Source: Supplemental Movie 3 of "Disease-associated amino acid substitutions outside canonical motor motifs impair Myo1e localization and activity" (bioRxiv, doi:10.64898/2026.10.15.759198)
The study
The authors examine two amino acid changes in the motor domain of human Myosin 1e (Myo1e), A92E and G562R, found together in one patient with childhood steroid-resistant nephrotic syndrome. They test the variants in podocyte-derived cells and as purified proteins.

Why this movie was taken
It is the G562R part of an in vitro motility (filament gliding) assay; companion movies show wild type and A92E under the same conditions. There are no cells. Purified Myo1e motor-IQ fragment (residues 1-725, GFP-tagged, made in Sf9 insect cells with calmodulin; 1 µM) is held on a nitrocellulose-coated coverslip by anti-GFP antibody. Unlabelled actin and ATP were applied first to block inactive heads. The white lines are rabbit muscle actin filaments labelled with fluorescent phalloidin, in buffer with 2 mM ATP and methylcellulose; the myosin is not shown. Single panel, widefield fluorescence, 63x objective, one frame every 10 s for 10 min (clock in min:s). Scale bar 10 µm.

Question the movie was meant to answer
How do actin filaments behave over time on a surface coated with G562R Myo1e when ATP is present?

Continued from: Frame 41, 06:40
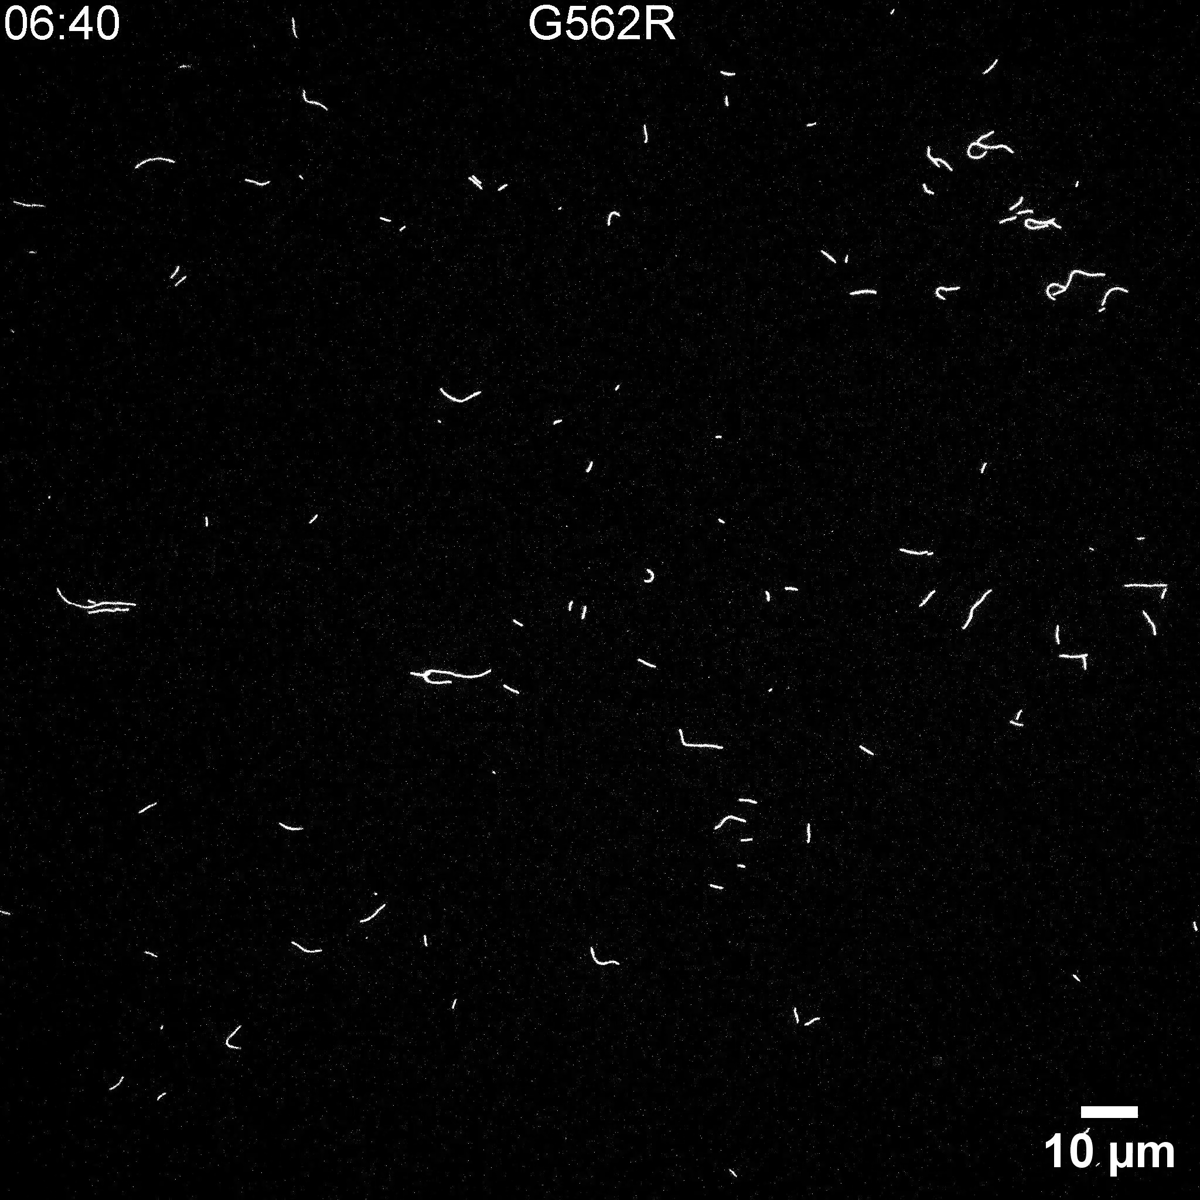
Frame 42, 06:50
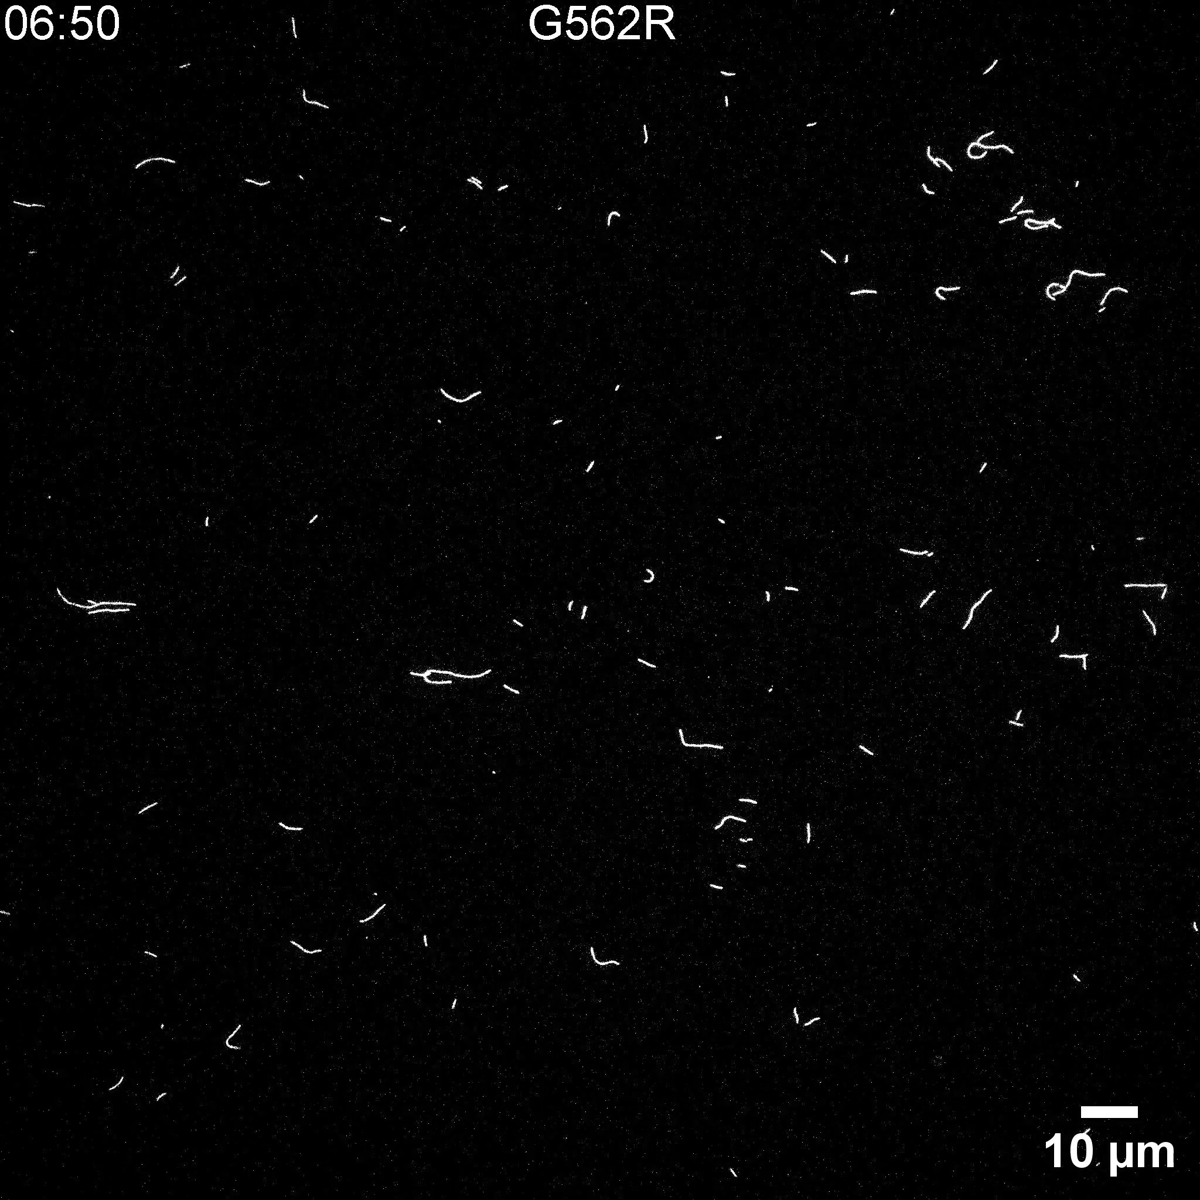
The G562R surface shows no directed transport in this 10 s step. Long filaments, hooks and loops keep their positions and shapes, and I see no clear landing or release. So short an interval cannot exclude very slow gliding by itself, so the tighter limit still comes from the preceding minutes.

Two short filaments change shape. In the one just above an L-shaped filament, the upper end stays put while the lower end swings sideways by about 1 µm and the filament bends. Gliding would move a whole filament along its axis, so this looks like a thermal swing about one anchor, leaving the rest free. In the lower cluster, a 2.5 µm filament that was straight at 06:40 now dips sharply at its middle. Actin is far too stiff to fold over about 1 µm by thermal motion, so it has probably cracked there, leaving two short arms joined or touching at a hinge. Neither change needs a power stroke, and neither shows whether G562R heads or nonspecific contacts form the anchors.

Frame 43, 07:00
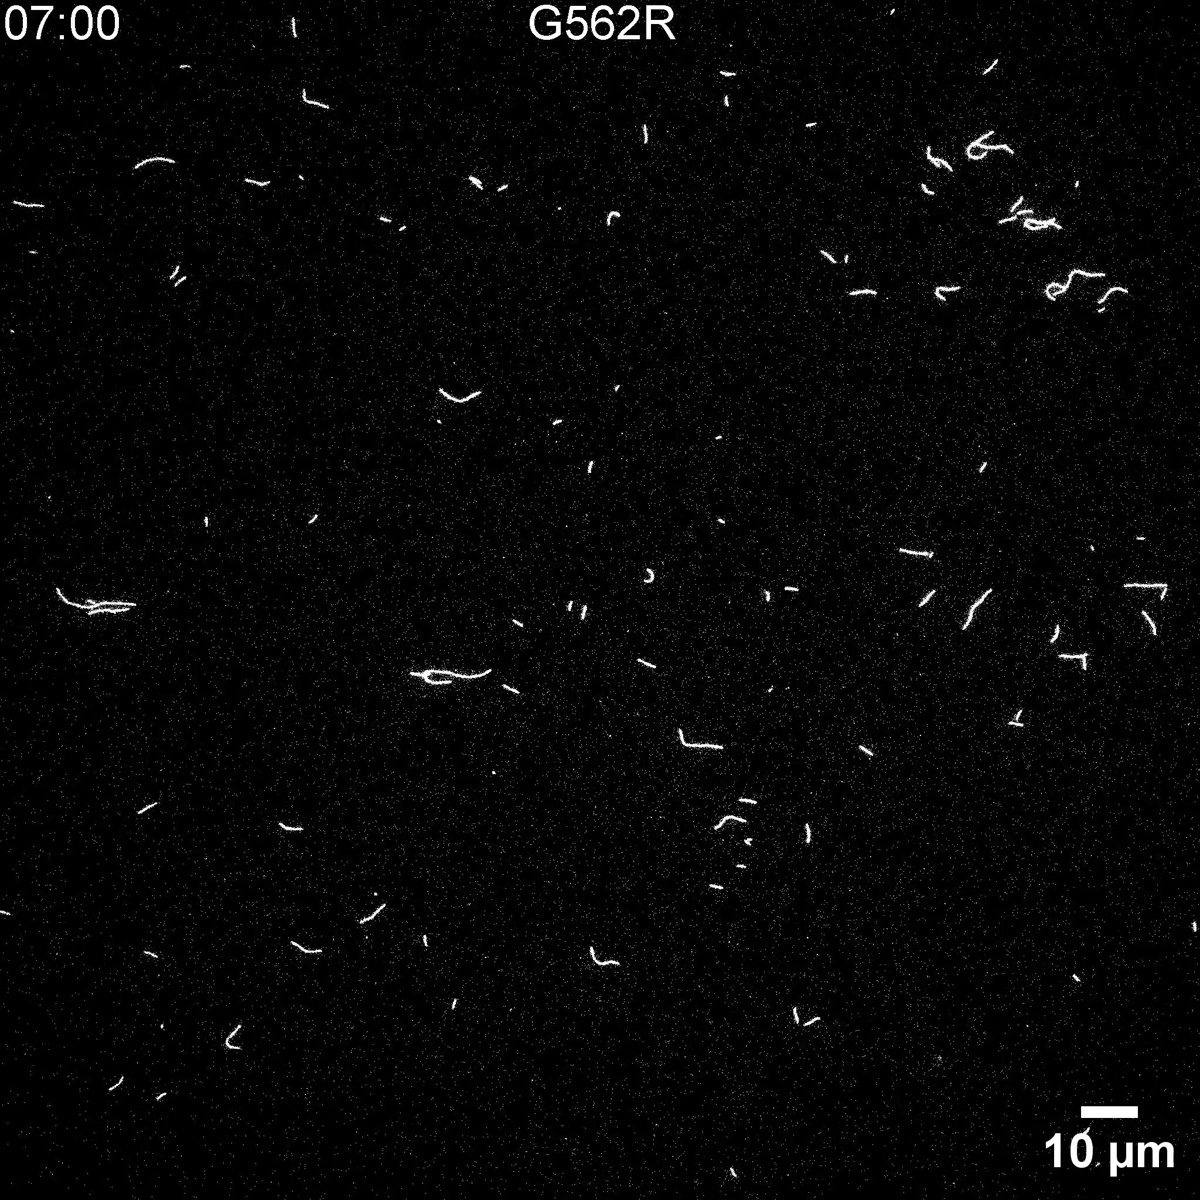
The G562R surface again shows no transport: the long filaments, hooks and loops keep their places and shapes over these 10 s. A shift of about 0.3 µm along a filament would be near the limit of detection, so this step alone excludes only gliding faster than roughly 30 nm/s. The tighter limit still comes from the whole record.

The cracked filament in the cluster below the long L-shaped one now folds into a tight V: one half holds its place while the other swings beneath it. An intact filament could not fold this sharply, so the two halves are probably separate or joined only at a weak hinge, with the loose half moving thermally. The arc beside the large looped filament swings its lower end slightly outward. Two closely paired short filaments in the upper part of the field look merged, but they have closed and reopened several times before, as loosely held neighbours would. The frame is noisier and displayed brighter than its neighbours, so the thicker look of filaments is not evidence of bundling. The anchors are holding, and their identity remains unresolved.

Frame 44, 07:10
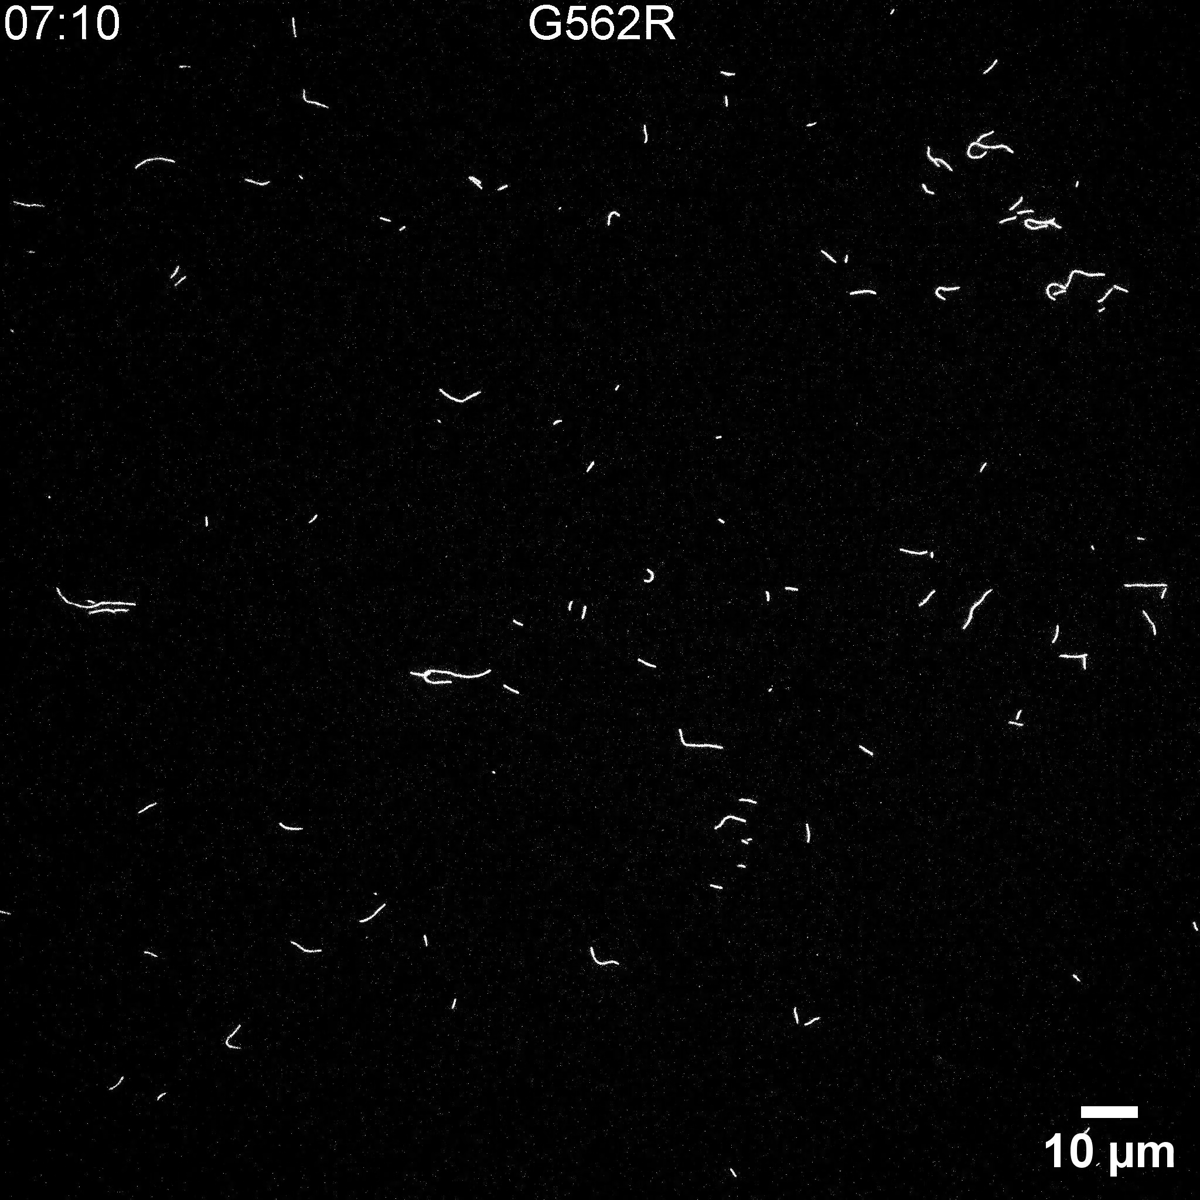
The G562R surface still holds actin without transporting it. The long filaments, hooks and loops keep their positions, and none advances along its axis. The filaments look thin again, so the thickening at 07:00 came from imaging, not bundling.

The most informative change is in an arched filament beside the large looped one on the right. Its smooth curve has become two nearly straight arms meeting at a sharp corner, while its ends stay roughly where they were. Intact actin resists such a kink, so the filament has probably cracked at the apex and let its arms relax, though no clear gap separates them yet. Stored bending plus photodamage would be enough, without a power stroke.

The folded filament in the lower cluster partly reopens, its loose half swinging about the hinge. The short filament above the L-shaped one straightens somewhat, and another near the middle of the field tilts in place. All fit thermal motion about sparse anchors, whose identity remains unresolved.

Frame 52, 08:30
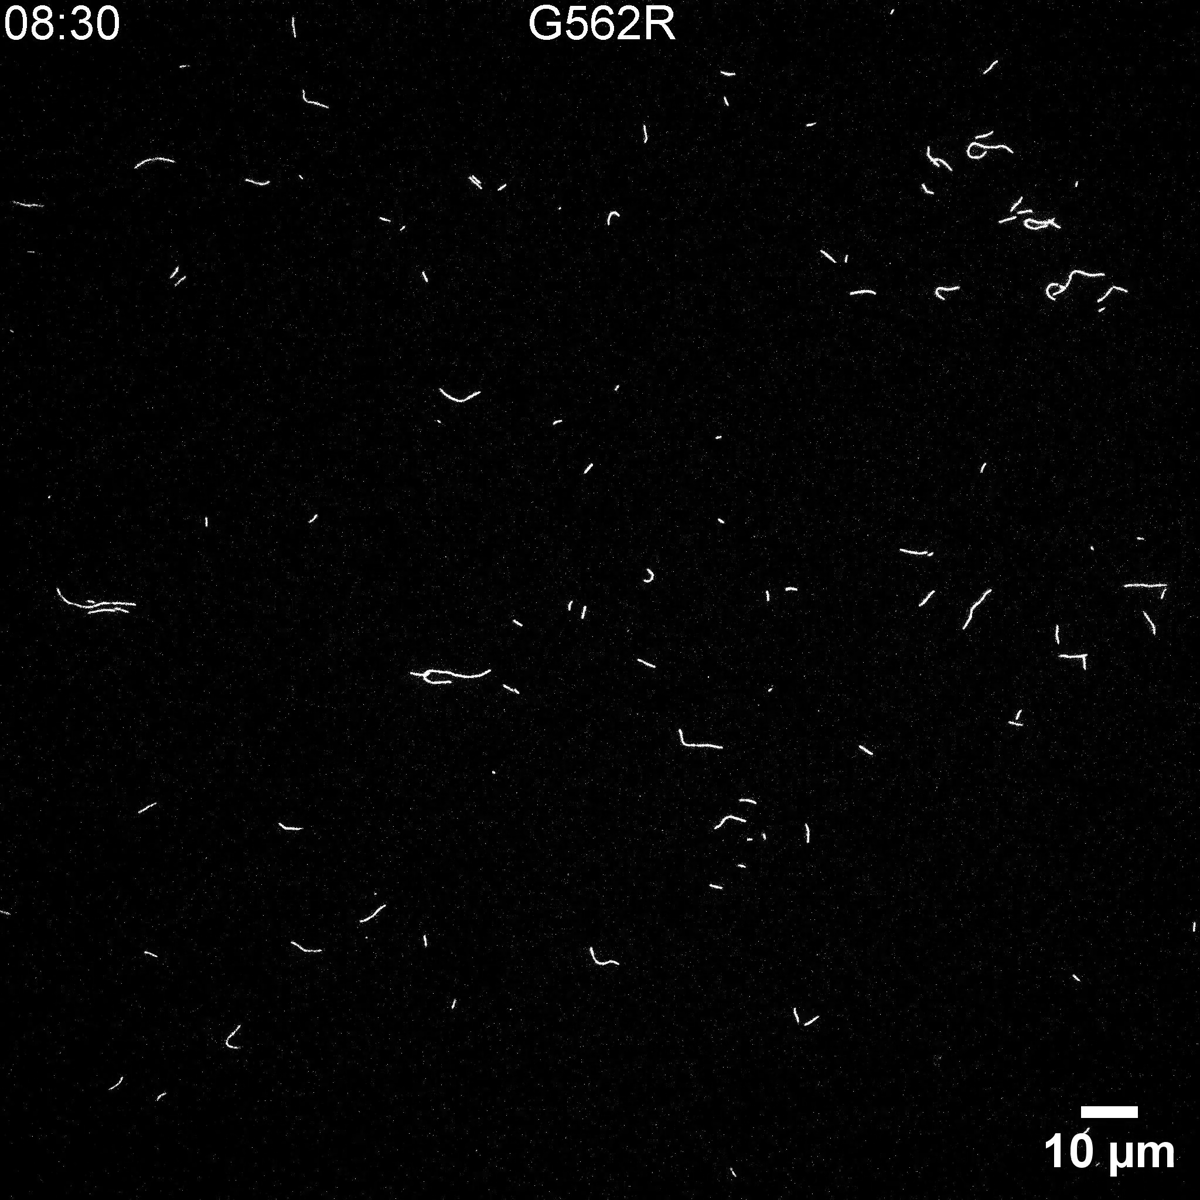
The G562R surface is still capturing and holding actin without transporting it. After 510 s the long filaments remain on their original tracks, so any sustained gliding must be at or below about 1 nm/s.

Capture is clearest above the V-shaped filament, where a short filament, absent at 07:20, is present by 07:40. It turns slightly by 07:50, then keeps its site through 08:30, still swivelling a little, rather than travelling. It probably arrived from solution and is held at one or a few points; its persistence shows that binding sites remain available, but not that they are G562R heads.

The cracked filament in the lower cluster completes its break. Its loose half swings right round the other until 08:20 and lies about 3 µm away at 08:30, while the anchored half, just over 1 µm long, has not moved. Only one half was held, and losing the hinge freed the other.

The strand beside the closed loop swings away again, while the paired short filaments once more appear as two separate lines, so they had not bundled. The faint gap at the corner of the right-hand L-shaped filament has deepened gradually over minutes; slow breakage, separation of two touching filaments or bleaching could explain it. None of this requires motor force.

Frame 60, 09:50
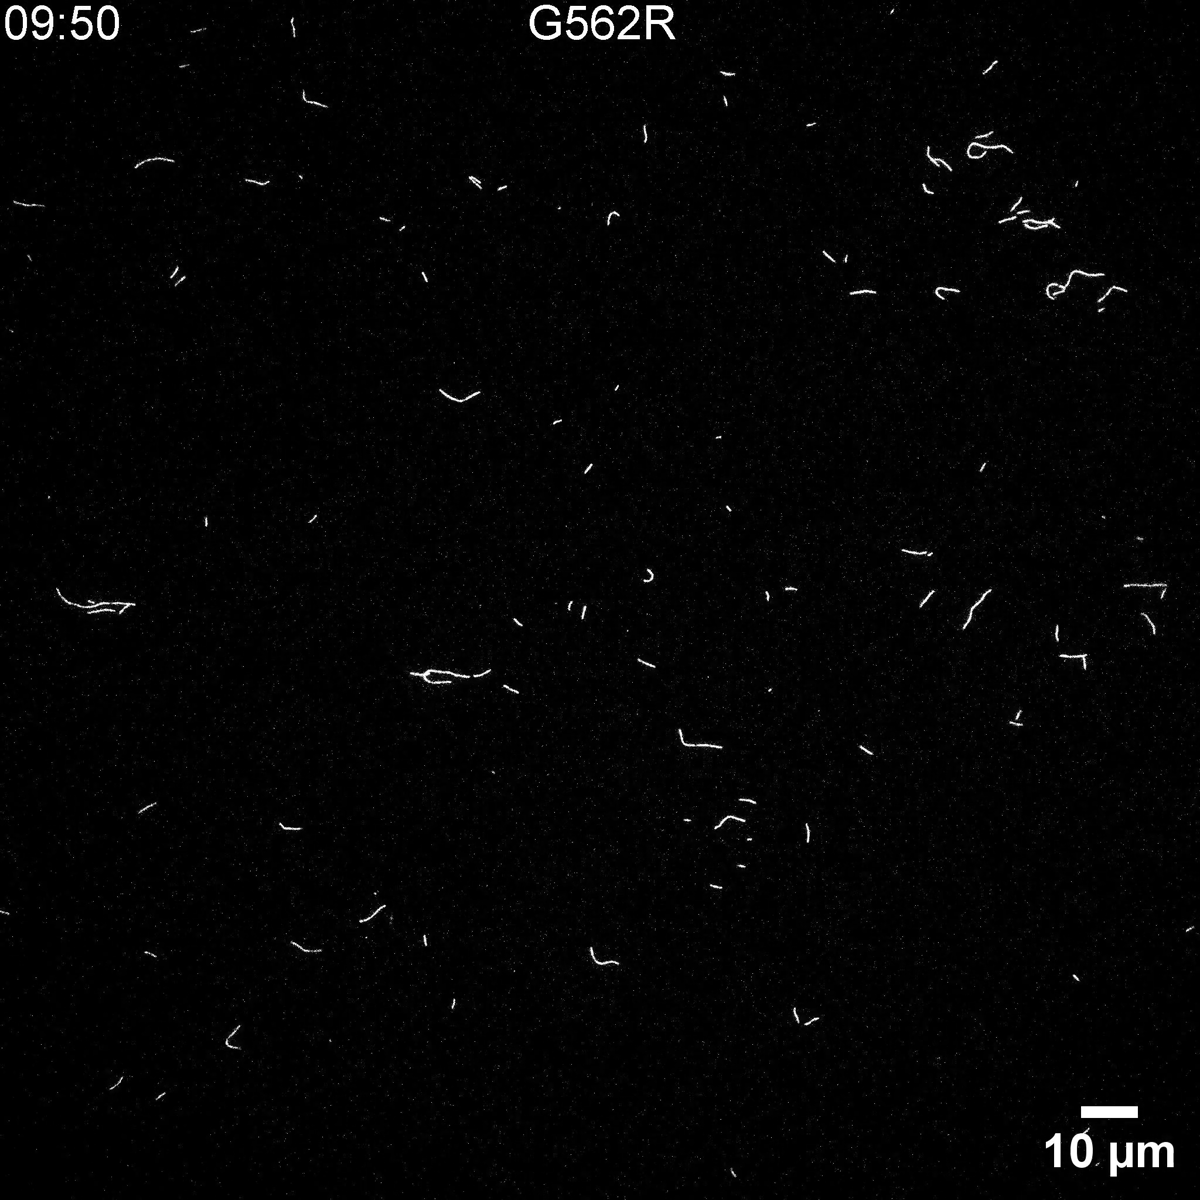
The G562R surface continues to hold actin without transporting it. After almost ten minutes the long filaments still lie on their original tracks, so sustained gliding cannot exceed about 1 nm/s.

The short filaments that move do so in jumps. One right of centre keeps its site, dims at 09:10, and by 09:20 lies about 2.5 µm away, where it stays. The dot-sized one to its right, which last hopped at 06:10-06:20, then held its new site for over three minutes, jumps about 4 µm by 09:40 and 2 µm more by 09:50 in a different direction. Long pauses between hops fit release, diffusion and recapture better than a motor's steady run, though such short pieces show no axis to test. Turnover continues: the loose fragment from the lower cluster has gone by 08:40, the tiny filament below the V-shaped one is lost, a faint filament lands near the upper edge by 09:20, and a short one appears left of the lower cluster at 09:40.

Breakage continues too. The lower strand of the long left-hand group, kinked for minutes, separates at the kink by 09:20 and its end piece turns aside. The narrow loop in the upper-right group opens at its rounded end at 09:40, and between 09:40 and 09:50 the long looped filament near the centre breaks near its tail. The pieces stay, so each probably has its own anchor. G562R shows no productive motility here, but the movie alone cannot separate strokeless binding from weak binding, few active heads or nonspecific anchoring.

